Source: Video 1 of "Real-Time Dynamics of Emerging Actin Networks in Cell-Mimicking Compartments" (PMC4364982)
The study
The authors confine purified rabbit skeletal muscle actin filaments in flow-free, quasi two-dimensional round microchambers (0.5 µm high, 5–30 µm wide). Each chamber opens to a supply channel through a narrow connecting channel, so solutes enter or leave only by diffusion. They add and then remove one of three agents (Mg2+ ions, PEG polymer or filamin) and film how the filaments respond.

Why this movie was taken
It covers the addition step for Mg2+ (50 mM), with long filaments (not shortened by gelsolin). Mg2+ is a counterion for negatively charged actin. There are no cells. Time-lapse epifluorescence, single greyscale panel: brightness reports actin (3 µM in total, Atto488-labelled, actin:Atto488-actin 10:1). The bright disc is one microchamber, about 20 µm across judging by the scale bar. Scale bar 2 µm. Playback is 3x real time; 100 frames, frame interval not stated, no printed clock.

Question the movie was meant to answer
Does the arrangement of the confined actin filaments change when Mg2+ diffuses in, and if so how and how fast?

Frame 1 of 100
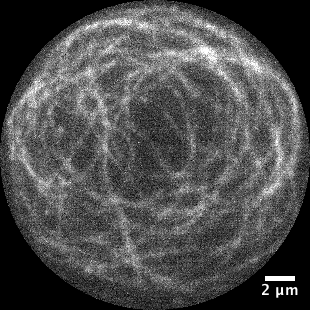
Purified actin filaments, with no motors, crosslinkers or cell around them, lie here in a chamber so shallow (0.5 µm) that they must spread out nearly flat. Each filament is a semiflexible, negatively charged polymer. In other work its persistence length is about 10 µm, comparable to this chamber's width, so long filaments must bend to fit, while thermal motion keeps them fluctuating and like charge keeps them apart. The experiment lets Mg2+ diffuse in through the connecting channel. Divalent counterions can screen actin's charge and, at tens of millimolar, are known to let filaments attract side by side, so the test is whether that happens under confinement.

At this moment the actin forms a loose, entangled web spread through the whole chamber. Many faint strands cross one another, with diffuse signal between them, probably from filaments blurred by motion or out of focus. The longer strands curve in broad arcs roughly following the wall, as expected if stiff filaments lower their bending cost by taking the gentlest available curve. Brighter stretches in the upper arcs probably mark filaments overlapping or running alongside each other; one frame cannot separate chance overlap from early attraction, nor show whether Mg2+ has already arrived. A small ring, under 2 µm across, may be a tightly bent filament or crossing strands.

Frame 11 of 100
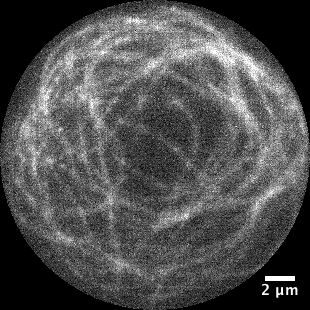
The filaments are still mobile and mostly separate: thermal motion keeps reshaping the web, and no lasting bundle has clearly formed. Bright stretches along the wall appear, shift and fade within a few frames, which fits filaments overlapping by chance and sliding apart again. The small ring noted at the start did not persist, so it was probably strands crossing rather than a stable loop.

The overall layout holds. Curved filaments circulate around an actin-poor centre crossed by only a few thin strands, as expected if long, stiff filaments avoid tight bends by following the wall. One long strand on the left stays recognisable while its path shifts, probably because entangled neighbours limit its sideways motion.

Toward the end, thicker, brighter strands appear in the upper right, and a short one lies below the centre. These could be the first side-by-side associations as Mg2+ begins to arrive, but crowding or overlap could look the same; bundling would require them to persist and gather in neighbours.

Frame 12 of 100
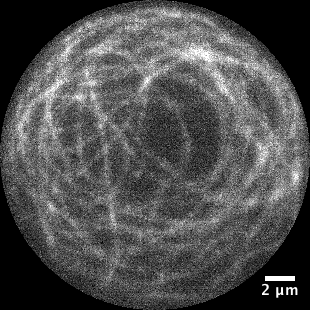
The filaments are still rearranging freely, so attraction has not yet locked them together. Within one frame the thick strands in the upper right lost much of their brightness and shifted, and the short bright piece below the centre no longer stands out; a fainter, longer arc now runs through that region. This weakens the suggestion that they were first bundles: chance overlap or brief alignment explains them better, though a bundle moving or tilting out of focus cannot be excluded.

Actin remains concentrated where arcs meet above the centre, and from there filaments now curve around a more clearly outlined actin-poor space, one bending fairly sharply on its left side. Such a bend is within reach of thermal fluctuation and contact with neighbours, so it need not mean Mg2+ is acting. The long strand on the left keeps roughly its course, as expected for a filament hemmed in by entanglement.

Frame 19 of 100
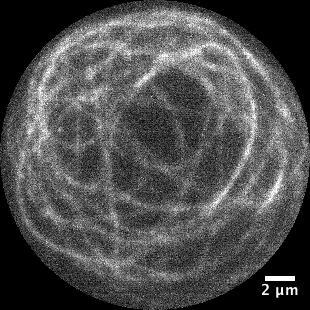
The filaments are slowing down and probably starting to associate side by side, though this is not yet settled. From about frame 15 the web looks more alike from one frame to the next than it did before, on every side of the chamber, while it is still just as diffuse. Weak, short-lived contacts that hinder sliding and bending would do this before bundles can be seen, although a shorter gap between frames could look the same.

On the right of the actin-poor centre, a loose, shifting band of filaments then gives way in the current frame to one long, smooth, bright arc with darker space on either side. That is what attraction would produce: neighbours zip together, concentrating actin in one strand and clearing the gaps. A short bright strand nearer the right wall has lasted about three frames, no longer than the earlier chance overlap in the upper right, so it is weak evidence. The arcs along the upper wall also look more distinct.

Mg2+ reaching the chamber and bridging or screening the filaments' charge is the likely cause. However, the long arc sharpened only in the latest frame, so brief alignment or better focus could still explain it. Thin strands still cross the centre and keep moving, and the long left strand remains, so any bundling is partial. The arcs follow the wall's curvature, suggesting that filaments already aligned by confinement pair most readily.

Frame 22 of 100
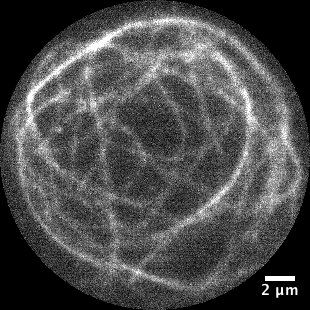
Side-by-side bundling is now well supported: the filaments are zipping together and staying together. Along the upper left wall, a broad, fuzzy band of separate filaments narrowed and brightened step by step into one thick strand, with darker gaps opening beside it. Such progressive gathering of neighbours is hard to explain by chance overlap. The long arc right of the centre has also persisted, and it now continues down to join the strand along the lower wall.

Mg2+-mediated attraction is the probable driver, though Mg2+ itself is not visible. Contact between two filaments brings adjoining segments close, so pairing can spread along their length from branch points like those where strands now meet. The upper left bundle runs straighter than the wall and turns sharply at its left end, probably because bundling stiffens it and joined strands pull on it.

Bundling remains partial: thin strands still cross the centre, and the short bright strand near the right wall, which I had counted as lasting, has blurred into a diffuse band.

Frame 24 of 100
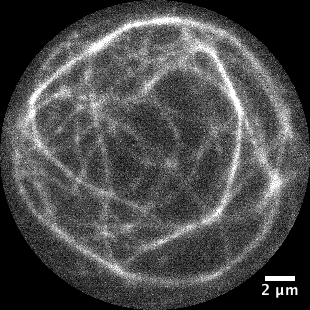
Bundling is spreading from isolated strands into a connected network, as filaments zip together and bundles meet at shared junctions. On the right of the centre, the loose upper part of the long arc tightened into a narrow, much brighter strand, which now forks below into an inner bundle and an outer branch. That branch reaches a bright node near the right wall, where the diffuse band has condensed. A fuzzy band on the left likewise sharpened into a thin strand running from the sharp corner of the upper left bundle toward the lower centre.

The forks probably mark places where paired segments split toward different partners. Attraction that lengthens the shared contact would draw the arms together and tension them without motors, which could explain why the right arc straightened and bent at its lower end. Its corner softened again by the current frame, so the bundles remain flexible and mobile, and thermal bending also contributes. Faint strands still crossing the centre show that much actin has yet to be gathered in.

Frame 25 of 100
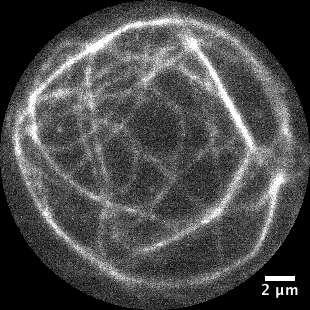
The actin bundles are behaving like zippers under tension: side-by-side attraction is lengthening the shared stretch and pulling it taut. Right of the centre, the curved upper part of the inner bundle has straightened into a bright rod within one frame. Its fork has moved roughly 2 µm down and outward, and the bundle now turns sharply there. A fork advancing along two arms as they pair would do this: each added contact lowers the energy, paying for the sharp bend and drawing in slack, without motors. Thermal motion or sliding of the whole bundle may contribute.

The outer branch is now only a fuzzy stub at the fork, so its link to the node near the right wall is uncertain; it may have been zipped in, detached or blurred. The strand below that node has sharpened, as has one along the left wall, which now approaches the upper left bundle's corner. Bundling is thus advancing at several sites, while thin strands across the centre remain ungathered.

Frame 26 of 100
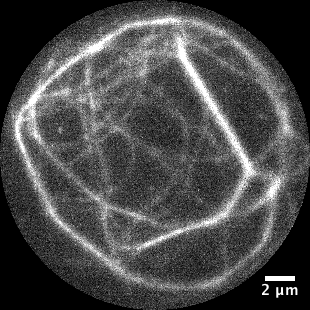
Zippering is still lengthening the main bundle while linking bundles into a nearly closed, tensed frame. Right of the centre, the straight rod has grown by somewhat more than 1 µm, and its lower corner has advanced about 1.4 µm down toward the lower wall. The whole rod has also swung about 1 µm toward the centre, so part of the corner's movement may be bundle displacement rather than new pairing. The thin strand that met the rod's inner side is no longer distinct; the rod probably swept it up, although a faint strand now lies on the outer side.

A faint link again joins the corner to the node near the right wall, so that connection probably was not lost. On the left, the wall strand has sharpened, straightened and now meets the upper left bundle at its corner, while the lower strand reaches the inner bundle below the centre. Straight segments between sharp corners suggest that attraction at junctions is balanced by bending stiffness. Faint central strands show that gathering remains incomplete.

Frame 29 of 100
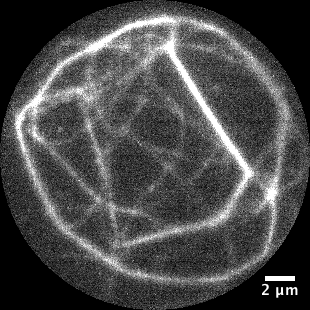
Zippering has slowed at the main bundle's lower corner but is organising its upper end, so the network is moving from rapid collapse toward a force-balanced frame. The lower corner barely moves, while within one frame the rod's blurred upper end becomes a bright three-way junction. One short arm ties it to the upper wall bundle and another fans toward the upper left. The junction has shifted somewhat under 1 µm toward that fan, and the rod has straightened and brightened. Arms pulling against one another as paired contacts grow would do this, and could also explain why the lower corner stalled.

The same process is gathering slack filaments elsewhere. Loose strands left of the centre have drawn into a thin, fairly straight strand that runs down to the end of the lower bundle. The node near the right wall has condensed, with straighter arms above and below it. The central strands stay faint and keep changing, so some actin remains unbundled or only weakly held.

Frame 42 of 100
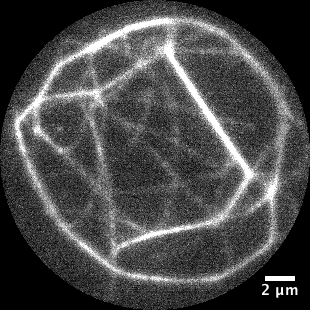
The bundles have settled into a slowly tightening, nearly static frame. Over these 13 frames the main rod and both its corners barely moved, whereas earlier a corner could advance micrometres in a single frame. This supports the force-balance reading: opposing arms have probably taken up the available slack, so further pairing would require bending or stretching stiff bundles. Bundling may be caught in this layout rather than finished.

Remaining changes are mostly local condensation of loose filaments. The diffuse fan left of the rod's upper end narrowed gradually into a thin, straight strand, joining the strand from the upper left corner at a shared junction. The lower bundle's left half also tightened and brightened, with its end now more clearly tied to the wall bundle. From the right-hand node, a more distinct arm runs to the lower bundle, and the wall bundle is more angular, consistent with tension between junctions. The faint central strands still fluctuate from frame to frame, so ungathered actin remains mobile.

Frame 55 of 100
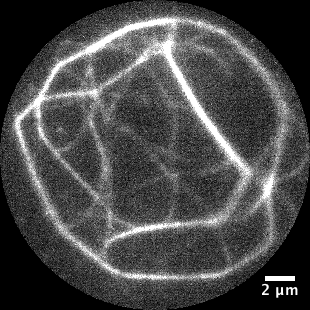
The frame of bundles keeps its layout, but it is still slowly readjusting, mostly inward. The main rod, straight before, starts to bow toward the centre about three frames into this stretch, and by the current frame its middle is displaced by roughly 0.3 µm while its ends move much less. The lower bundle's left half lifts toward the centre by about half a micrometre, its end sliding along the wall bundle and curving more tightly into their link. The wall bundle beneath is drawn inward by about 0.2 µm. A rod held purely by end-to-end pull would stay straight, so "taut" was too simple: it is probably being compressed slightly or pulled sideways by thin strands, with bending stiffness resisting. Its neighbours moving inward as well makes a sideways pull plausible, but no force is seen directly.

Little lasting new pairing is evident. On the left, the strand below the upper left corner looked beaded only at frame 42 and is continuous from the next frame on, as it was shortly before, so this was a fluctuation or defocus rather than slack being gathered. In the centre, faint strands repeatedly meet near one point and now form a recognisable thin fork with an arm to the lower bundle, suggesting weak attachment, though they still fluctuate. The segment below the rod's corner alternately blurs and sharpens, so its fuzziness now need not mean that the bundle is loosening.

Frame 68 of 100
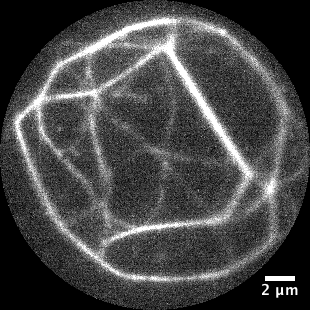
The main rod has returned to a straight, force-balanced state. Its bow falls by about half within a frame of the last note and is nearly gone a few frames later, while its ends barely move, and it then stays straight. This means the bow was a reversible bend, not the sustained compression I suggested. A passing sideways pull or thermal bending probably caused it, and the bundle's stiffness and renewed end-to-end tension then restored it. The segment below the rod's corner sharpens and then blurs again, so its fuzziness comes and goes rather than marking lasting loosening.

Residual pairing is visible mainly at one junction. At the rod's upper end, the arm toward the left splits and rejoins several times before it ends as one straight bundle, as if loosely held filaments were pairing up. The strand descending from the left junction varies in brightness without a lasting gain, as a thin, still mobile bundle would. The right-hand node becomes a compact crossing. In the centre, thin strands keep meeting near one shifting point, with arms toward the rod's corner and the left junction. These weakly held filaments still fluctuate, but they remain uncollapsed, probably because their attached ends leave little slack to zip further.

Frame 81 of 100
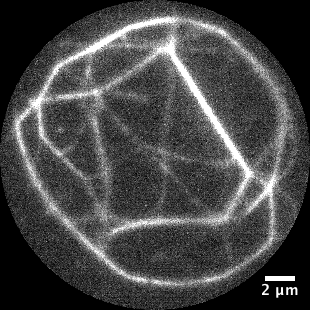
The actin network stays arrested in its bundled layout, with remaining changes confined to junctions. The main rod stays straight and its ends barely move, which supports the view that opposing arms and bundle stiffness block further collapse.

The clearest change is a loosening: the lower bundle's curved left end, tied to the wall bundle at first, draws back gradually by somewhat under 1 µm, and the link fades into a diffuse patch. Its filaments have probably splayed or partly separated under tension, though tilting out of focus could look similar, and residual signal there means full detachment is not shown. The wall bundle below also moves outward by about 0.2 µm, back to roughly where it lay before it was drawn inward around frame 55, as expected if an inward pull weakened. Junctions are therefore not permanently locked, and their rearrangement need not always mean more pairing.

Elsewhere, the arm running from the right-hand node toward the lower bundle sharpens, and a thin central strand toward the lower bundle's right corner becomes clearer. Local bundling thus continues, while other central filaments remain weakly gathered.

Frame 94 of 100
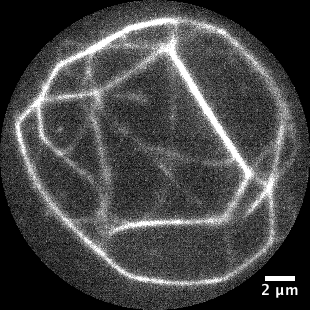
The bundled network remains arrested: the main rod, its corners and the main junctions hold their positions, so the layout is stable on this timescale. The loosened left end of the lower bundle neither recovers its clear tie to the wall bundle nor visibly retreats further. That local weakening therefore did not spread, probably because other junctions carry the load. The wall bundle at the lower right looks slightly more angular, with straighter stretches between bends, but the shift is small.

Motion is confined to thin, weakly bundled strands. The central fork alternately meets and separates from the strand above it, and a short strand projecting from the left junction swings without gaining a lasting partner. The strand descending from that junction sharpens and then blurs again. Thick bundles are thus too stiff and well anchored to move much, while thin ones still fluctuate thermally. Attraction has probably not run out; the remaining filaments may simply be held too far apart to pair.

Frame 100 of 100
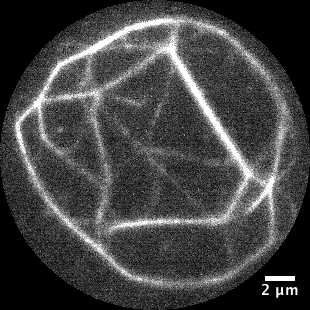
The actin network ends the movie arrested: the main rod, its corners and the anchoring junctions stay in place, and only thin strands keep fluctuating. The short strand projecting from the left junction swings up close beside the arm leading to the rod, stays near it for a few frames, then swings away again. This weakens my suggestion that leftover filaments are simply too far apart to pair. Close approach is not always enough, perhaps because a strand must align, lie at the same depth and overcome the cost of bending. The central strands likewise keep changing where they meet. The more angular lower-right wall bundle I noted sharpens and blurs repeatedly, so it was not a lasting change.

Overall, loose filaments became a bundled, branched network mostly between frames 19 and 29, followed by slow local adjustment. That fits Mg2+-mediated attraction, limited by bundle stiffness and anchoring junctions, though this movie alone cannot prove the cause or, without a frame interval, give a rate.

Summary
Actin filaments are stiff, negatively charged polymers that thermal motion keeps reshaping when nothing holds them together. From frame 1 to about frame 18, they formed a loose, entangled web curving along the chamber wall, with only transient overlaps; from about frame 15 the web changed less from frame to frame, perhaps as the first weak contacts formed. From about frame 19, and clearly by frame 22, neighbouring filaments gathered into lasting bundles. Between frames 24 and 29, bundles joined at forks. The main bundle straightened into a rod while its lower corner advanced about 2 µm and then 1.4 µm in successive frames, as expected if side-by-side attraction lengthens paired contacts and draws in slack without motors. By frame 30, the main layout was set and nearly arrested, probably because bundle stiffness and anchoring junctions opposed further collapse. Later changes were local: the rod bowed by about 0.3 µm from frame 45 to 55 and was nearly straight again by about 61, thin strands fluctuated, and one junction loosened by 81. At frame 100, the layout remained, with thin strands still moving. Mg2+ probably drove the attraction by screening or bridging actin's charge.

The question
Yes, the arrangement changes: a diffuse web of filaments becomes a connected network of bundles with straight segments and sharp corners. Frames 1 and 22 show the start and the early bundles, frames 25 and 26 the rapid zippering, and frames 68 and 100 the persistent network. Most reorganisation falls between frames 19 and 29. The frame interval is not stated, but playback is only 3x real time: if the file runs at an ordinary 5–30 frames per second, these ten frames took roughly 1–6 seconds. Fast zippering at 50 mM Mg2+ is also reported for actin held between pillars (PMC4556452). The movie answers the causal part only partly: Mg2+ is not visible, its arrival time is unknown, and diffusion delay cannot be separated from bundling time. The study's Mg2+-removal movie supports the cause, since a similar bundled network there frays back into a diffuse web.

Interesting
First, bundles straighten between sharp corners without motors (frames 24–29). Attraction may convert new contact into tension; other work measured only 0.1–0.2 pN for single filaments (cited in PMC4556452). I am fairly confident of zippering but less so of sustained tension, since the rod later bowed. Cutting a bundle with a laser and measuring recoil at several Mg2+ concentrations would test this.

Second, the lower bundle's left end draws away from the wall bundle by frame 81 and remains retracted at frame 100. Junctions may rupture or unzip under load. My confidence is moderate, because defocus could hide a remaining link. Two-colour filaments and focal stacks would distinguish sliding, splaying and tilting.

Third, a bundle along the wall becomes a polygon-like outer frame, while thin central strands stay ungathered. Confinement may pre-align filaments and set where bundles form, trapping the network before full collapse. The PEG movie of the same study also ends in a polygon-like frame, so the shape is not specific to Mg2+, whereas its Mg2+ cluster movie, probably with shortened filaments, gives mostly separate rods. The trap may not be final: the removal movie opens on straighter, thicker bundles in a strikingly similar layout, possibly this chamber later. Filming one arrested chamber for minutes to hours would show whether it keeps tightening.

